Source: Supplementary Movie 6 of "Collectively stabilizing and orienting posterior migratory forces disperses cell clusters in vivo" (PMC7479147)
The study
The authors use two-photon live imaging of Drosophila embryos to ask how primordial germ cells (PGCs), a group of about 30-40 cells carried inside the embryo at gastrulation and enclosed by the endoderm, come apart from their cluster. They compare wild type with mutants lacking the receptor Tre1.

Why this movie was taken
It is the wild-type time-lapse of myosin II; a separate movie shows the tre1 mutant. It was taken before the endoderm's epithelial-to-mesenchymal transition. Left, grey: lifeact-tdTomato, an F-actin marker driven by the germline nanos promoter. Right, pseudocolour (brighter means more signal): GFP-tagged myosin II regulatory light chain under its own regulation, so not restricted to PGCs. Both panels show the same single Z plane. The cyan line appears to outline the PGC cluster (not explained in the caption). Printed clock 0 to 18 min; 10 frames, so probably about 2 min apart. No scale bar in the frames.

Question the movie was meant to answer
Where is myosin II in the wild-type cluster, and does its distribution change or stay the same over this period?

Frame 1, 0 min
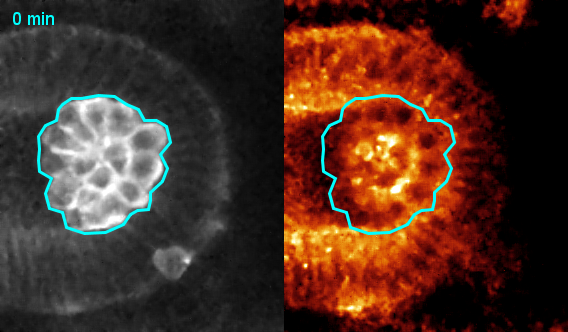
The primordial germ cells (PGCs) sit as a compact cluster in the pocket of the posterior midgut, enclosed by a thick columnar endoderm that has not yet loosened into mesenchyme. Later they must let go of one another and cross this wall. Earlier work suggests that the receptor Tre1 polarizes PGCs, moving Rho1 and E-cadherin toward the inward-facing rear of each cell. Myosin II pulling on actin there could retract the rear and strain the contacts between neighbours. The movie tests whether wild-type myosin has such an arrangement and keeps it.

At the start the PGCs are still tightly joined, with lifeact marking F-actin along nearly every cell border. Several cells on one side are wedge-shaped and taper toward the middle, as in a rosette. Myosin II is already uneven: its brightest patches and a ring-like structure lie in the interior, while the outer parts of peripheral PGCs are dim. That fits inward-facing rears, although one plane cannot assign each patch to a cell, and central cells may contribute. The endoderm also carries myosin, as expected from a reporter not restricted to germ cells. One lifeact-positive cell, probably a PGC, lies apart near the outer edge of the endoderm.

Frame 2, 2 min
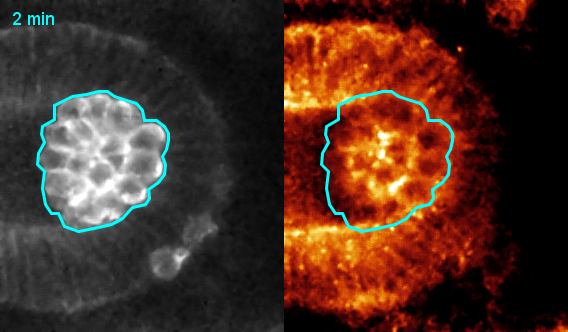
The cluster keeps its myosin II concentrated in the interior while individual myosin structures remodel, which suggests a maintained polarity built from short-lived contractile assemblies. The ring-like structure is no longer recognizable in this plane and the central patches have regrouped, but an elongated band deeper in the cluster persists, lying along an interior border that is also rich in F-actin. Myosin filaments typically turn over within minutes, so the ring could have disassembled, though a small shift in depth could also have removed it. The outer parts of the peripheral PGCs stay dim, as expected if contractility is held at their inward-facing rears.

The PGCs remain joined despite slight changes in shape, so any pull on their contacts has not yet separated them here. Beside the isolated lifeact-positive cell, a second body that was only a faint patch at 0 min has brightened and gained an outline, with bright F-actin between the two. It is probably another PGC moving further into the plane, although a large protrusion is possible.

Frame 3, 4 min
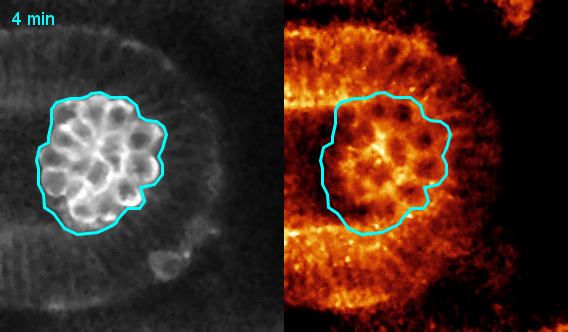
The wild-type PGCs lose much of their brightest myosin II in this interval but keep what remains in the interior. The area of intense signal falls by more than half, mostly because the elongated deeper band loses its sharp form and leaves broader, weaker patches. So that band was not a lasting cable, although a small change in depth could contribute. The separate central patches now form a branched streak where the tapered cells' F-actin borders converge. This strengthens the case for myosin at inward-facing rears, probably meeting at a shared rosette centre. F-actin at that point does not fall with the myosin, so the two are not simply dimming together.

Round dark areas within peripheral PGCs are probably nuclei, so some of their dimness reflects nuclear exclusion, but their outward-facing edges also lack a strong myosin band. A notch between two peripheral cells has deepened, perhaps as their outer surfaces rounded, yet both remain attached to the cluster.

Beside the isolated lifeact-positive cell, the second body has dimmed but is still there, and the bright F-actin between them has shrunk to a small spot, consistent with cells shifting in depth or a contact or protrusion narrowing.

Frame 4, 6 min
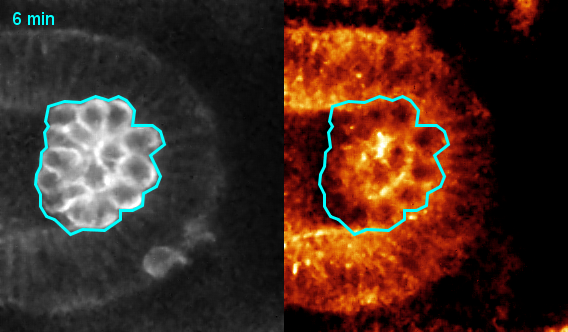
The PGCs again concentrate myosin II at the inner ends of the cluster, and its assemblies are now more condensed. The branched streak has become a compact, brighter patch near the F-actin convergence point. A straight band has also reappeared deeper in the cluster, roughly where one faded by 4 min. This modifies my earlier reading: the band may not be continuous, but myosin seems to return to a similar interior zone, as pulsed assembly at a stable polarity site would predict. Refocusing could also produce this.

The streak, band and smaller patches partly surround one or two central cells, so some myosin may belong to those cells rather than to peripheral rears.

One peripheral PGC now bulges outward between two indentations, while the earlier notch has become shallower. Its inner side remains joined to the cluster, so this is local reshaping, not detachment. The isolated cell now tapers on one side, possibly into a protrusion or a retracting tail.

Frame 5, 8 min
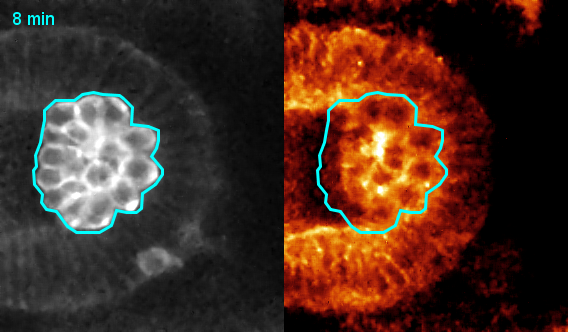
The PGCs build up myosin II at the same interior site rather than letting it disperse. The patch near the F-actin convergence point is larger and brighter than at 6 min and has gained a side lobe. Strong myosin has lain within a fraction of a cell width of this point in all five frames so far, first as separate patches, which favours a lasting contractile centre that gains and loses filaments, although slight refocusing could add brightness.

The deeper band has broken into separate foci around a central PGC, whose F-actin border is now clearly closed. Thin myosin strands follow parts of that border, so the foci probably lie at contacts between this cell and its neighbours, and one plane cannot say which side carries them.

F-actin is bright at a few outer PGC edges without equally strong myosin, so outer actin need not be contractile. A small myosin spot does appear near the edge between two peripheral cells, so the exclusion is not absolute. The bulging PGC remains attached, and the isolated cell keeps its tapered end.

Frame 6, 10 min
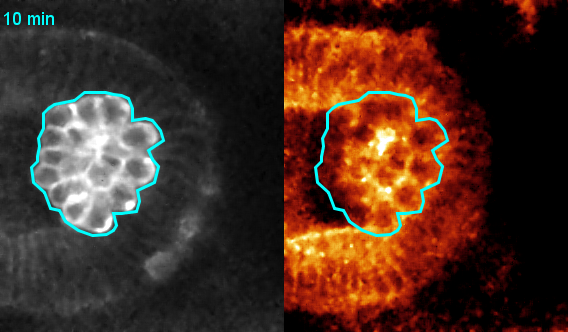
The PGCs hold myosin II at the same interior sites for another interval, so the polarity now looks steadier than the assemblies within it. The brightest patch stays at the F-actin convergence point, broadening at one end and losing much of its side lobe. Around the central PGC, the main foci from 8 min are still present in nearly the same arrangement, which suggests that some contact-associated assemblies last at least two minutes. The small myosin spot near the outer edge has faded, so that exception was brief.

F-actin now forms bright caps on several outward-facing PGC edges without matching myosin patches. These may be protrusive or cortical actin, separate from the contractile interior. The notch beside the bulging PGC has deepened slightly, but its inner side stays joined to the cluster.

The isolated cell has dimmed and lost its dark centre while the second body beside it has brightened. Opposite changes in two neighbours suggest that they are separate cells shifting through the focal plane.

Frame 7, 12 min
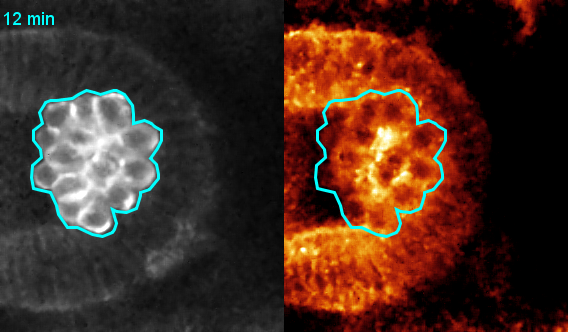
The PGCs now join their interior myosin II into longer assemblies along cell contacts, without moving it outward. The patch at the F-actin convergence point persists and extends a tail toward the central PGC. The separate foci around that cell at 10 min have given way to an arc on one side and a short bar on the other, together forming an incomplete ring. Filaments could be coalescing or newly recruited along these contacts, though a slight depth change could reveal more of the same border. This is not the ring of 0 min returning: that one was about half as wide, lay nearer the lumen and did not surround a dark, nucleus-like centre. The present ring follows a whole cell's border, and it leaves open how much myosin belongs to the central cell.

Peripheral PGCs look more individually rounded, with new shallow notches between neighbours on the lumen-facing side and a deeper one between two endoderm-facing cells. This could mean weaker outer contacts or higher cortical tension, but their inner sides remain joined. The F-actin caps have dimmed at some outer edges and persist at others, still without matching myosin.

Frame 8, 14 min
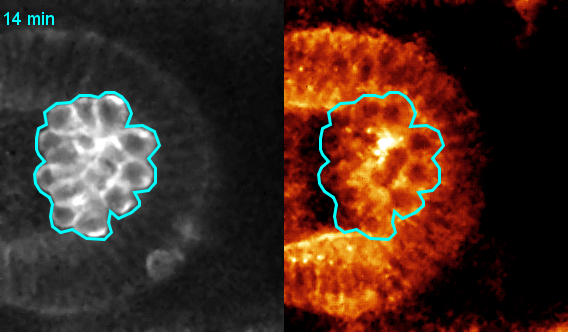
The PGCs now put their strongest myosin II back into one site. The patch at the F-actin convergence point has a larger intense core than at 12 min, with short branches running between the converging cells, and F-actin has brightened there too, without a rise across the cluster. Both reach about the level they had at 10 min, so myosin and actin seem to have dipped and recovered together. That fits repeated contractile pulses at the inner ends of these cells, although refocusing could contribute. The incomplete ring around the central PGC has meanwhile blurred into broad, weaker signal, and its short bar has shrunk to a small patch. The longer assemblies I described at 12 min were therefore brief, whereas myosin has stayed strong around the convergence site since the start.

Outer edges still lack strong myosin, even where F-actin caps persist. A PGC on the lumen-facing side now bulges more separately from its neighbours, but the cluster remains joined.

The isolated cell again shows a rounded outline and dark centre, with a dim body nearby, so it has probably come back into focus.

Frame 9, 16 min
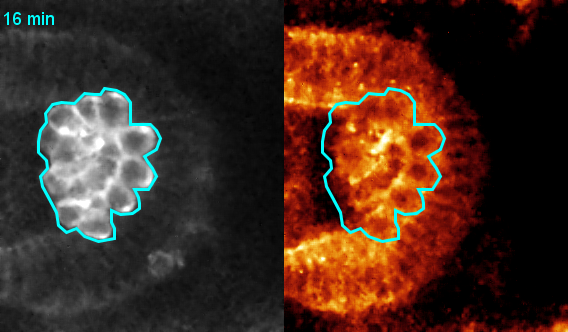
The PGCs let their strongest myosin assembly relax and spread, but keep it at the convergence site. The patch of 14 min is now a narrower, dimmer bar with about half the area of intense signal, and a weaker streak continues deeper along the interior. F-actin there has also dimmed. This fits the decline of a contractile pulse, although a slight depth change could contribute. The broad signal around the central cells has sharpened into strands again, including a patch at the inner sides of the endoderm-facing peripheral PGCs. That inner-side position supports rear enrichment in those cells, though their neighbours share the contact.

A small myosin focus has strengthened at an F-actin-rich junction nearer the lumen, so myosin is not confined to one centre. Another bright F-actin streak elsewhere has much weaker myosin, showing again that the two need not rise together.

The lumen-facing PGC that bulged at 14 min now sits flatter against its neighbours, so that change was reversible (or out of plane), not a step toward detachment. On the endoderm-facing side, by contrast, the notch between two PGCs has deepened, though both remain joined to the cluster at their inner sides.

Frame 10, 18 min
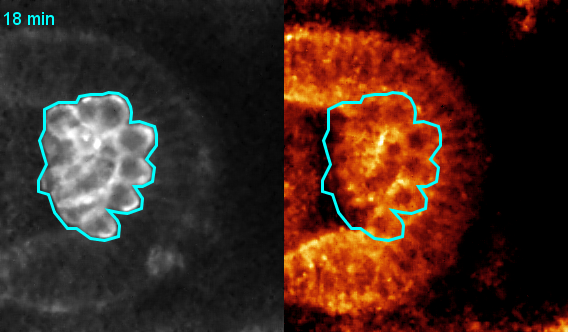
The PGCs end the movie with myosin II still richest at their inner sides, but with the weakest inside-to-outside contrast so far. The bar at the convergence site is now a short, thin line trailing into a weaker streak, with about a third of the intense area it had at 16 min. This is consistent with the pulse of 14 min running down. F-actin has also dimmed somewhat across the cluster, so bleaching or a depth change may contribute. The patch behind the endoderm-facing PGCs has instead lengthened along the inner border of one of them, which strengthens the case for rear enrichment there, although its neighbour shares that contact. The focus nearer the lumen has faded, so it was brief, and F-actin there has dimmed too.

F-actin caps persist on several outer edges without matching myosin. The notch between two endoderm-facing PGCs has narrowed and cut further in, but both remain attached.

Over 18 min, then, the wild-type cluster keeps the direction of its interior bias while the assemblies turn over within minutes and the contrast slowly falls, mostly against the endoderm-facing cells. The outer parts of the lumen-facing cells stay very dark. That fits sustained polarity before dispersal, with a strength that is not constant.

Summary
Before dispersal, wild-type PGCs remain a cohesive cluster inside the epithelial midgut pocket. Other work shows that Tre1 regulates E-cadherin and lets PGCs form a radial group of polarized cells (PMC13273321). Contractility at their inward-facing rears could eventually loosen contacts. In this movie, myosin II is richest in the interior throughout. The outer parts of lumen-facing PGCs are darkest, and those of endoderm-facing PGCs are intermediate, perhaps partly from nearby endoderm signal.

The assemblies themselves keep remodelling. Separate patches, a small ring and a band at 0-2 min lose more than half of their intense signal by 4 min, leaving a branched streak where the F-actin borders of tapered cells converge. Myosin there enlarges from 6 to 10 min, its intense core dips at 12 and recovers at 14 min, then it thins to a line by 18 min. Foci, arcs and bands come and go around central cells. Pulsed assembly at lasting polarity sites is a likely explanation, although focal shifts may contribute and 2 min sampling cannot resolve fast pulses. Notches between endoderm-facing PGCs deepen from 10 to 18 min, but no cell is seen separating from the cluster.

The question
Myosin II is enriched toward the cluster's interior in every frame, and this location does not reverse or move outward. Its strength does change. A pixel in the core is brighter than one in the outer zone in about 92% of comparisons at 0 min and 74% at 18 min, while the matching figure for F-actin shows no such fall. The fine distribution changes too, from patches and a band (0 min) to a streak (4 min), a strong patch (10 and 14 min) and a thin line with a separate inner-border patch (18 min). So the bias persists in direction while it weakens and its assemblies turn over.

Assignment to the rear of individual PGCs is probable but unproven, because neighbours share contacts, the reporter is not PGC-specific and only one plane is shown. In the companion tre1 movie the same comparison gives about 50% or slightly less throughout, although F-actin is still brighter inside. A wild-type cluster filmed during dispersal again has an interior bias. These single clusters fit a need for Tre1, but do not prove it.

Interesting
1. Myosin and F-actin at the convergence site are both high at 10 min, dip at 12, recover at 14 and decline at 16. This could be a repeated contractile pulse shared by several rears; I am moderately sure. Faster volumetric imaging with a Rho1 activity sensor, plus laser cuts to measure tension, would test it.

2. Endoderm-facing PGCs round up and the notches between them deepen (10-18 min), while their inner sides stay joined and several outer edges carry F-actin caps without matching myosin. Outer contacts may loosen first, with caps marking protrusive fronts. Over the movie the interior myosin contrast falls, mainly against these cells, so tension may be redistributing as they round. The shape change is fairly clear, its cause uncertain. E-cadherin imaging and local inhibition of Arp2/3 or Rho1 would separate adhesion, protrusion and cortical tension.

3. A lifeact-positive cell lies near the endoderm's outer edge from the start, with a dimmer neighbour beside it that brightens and fades and is faintest at the beginning and end. They may be PGCs left outside at gastrulation or early migrants; identity is probable, origin unknown. Vasa staining and tracking in 3D from the blastoderm stage would decide.

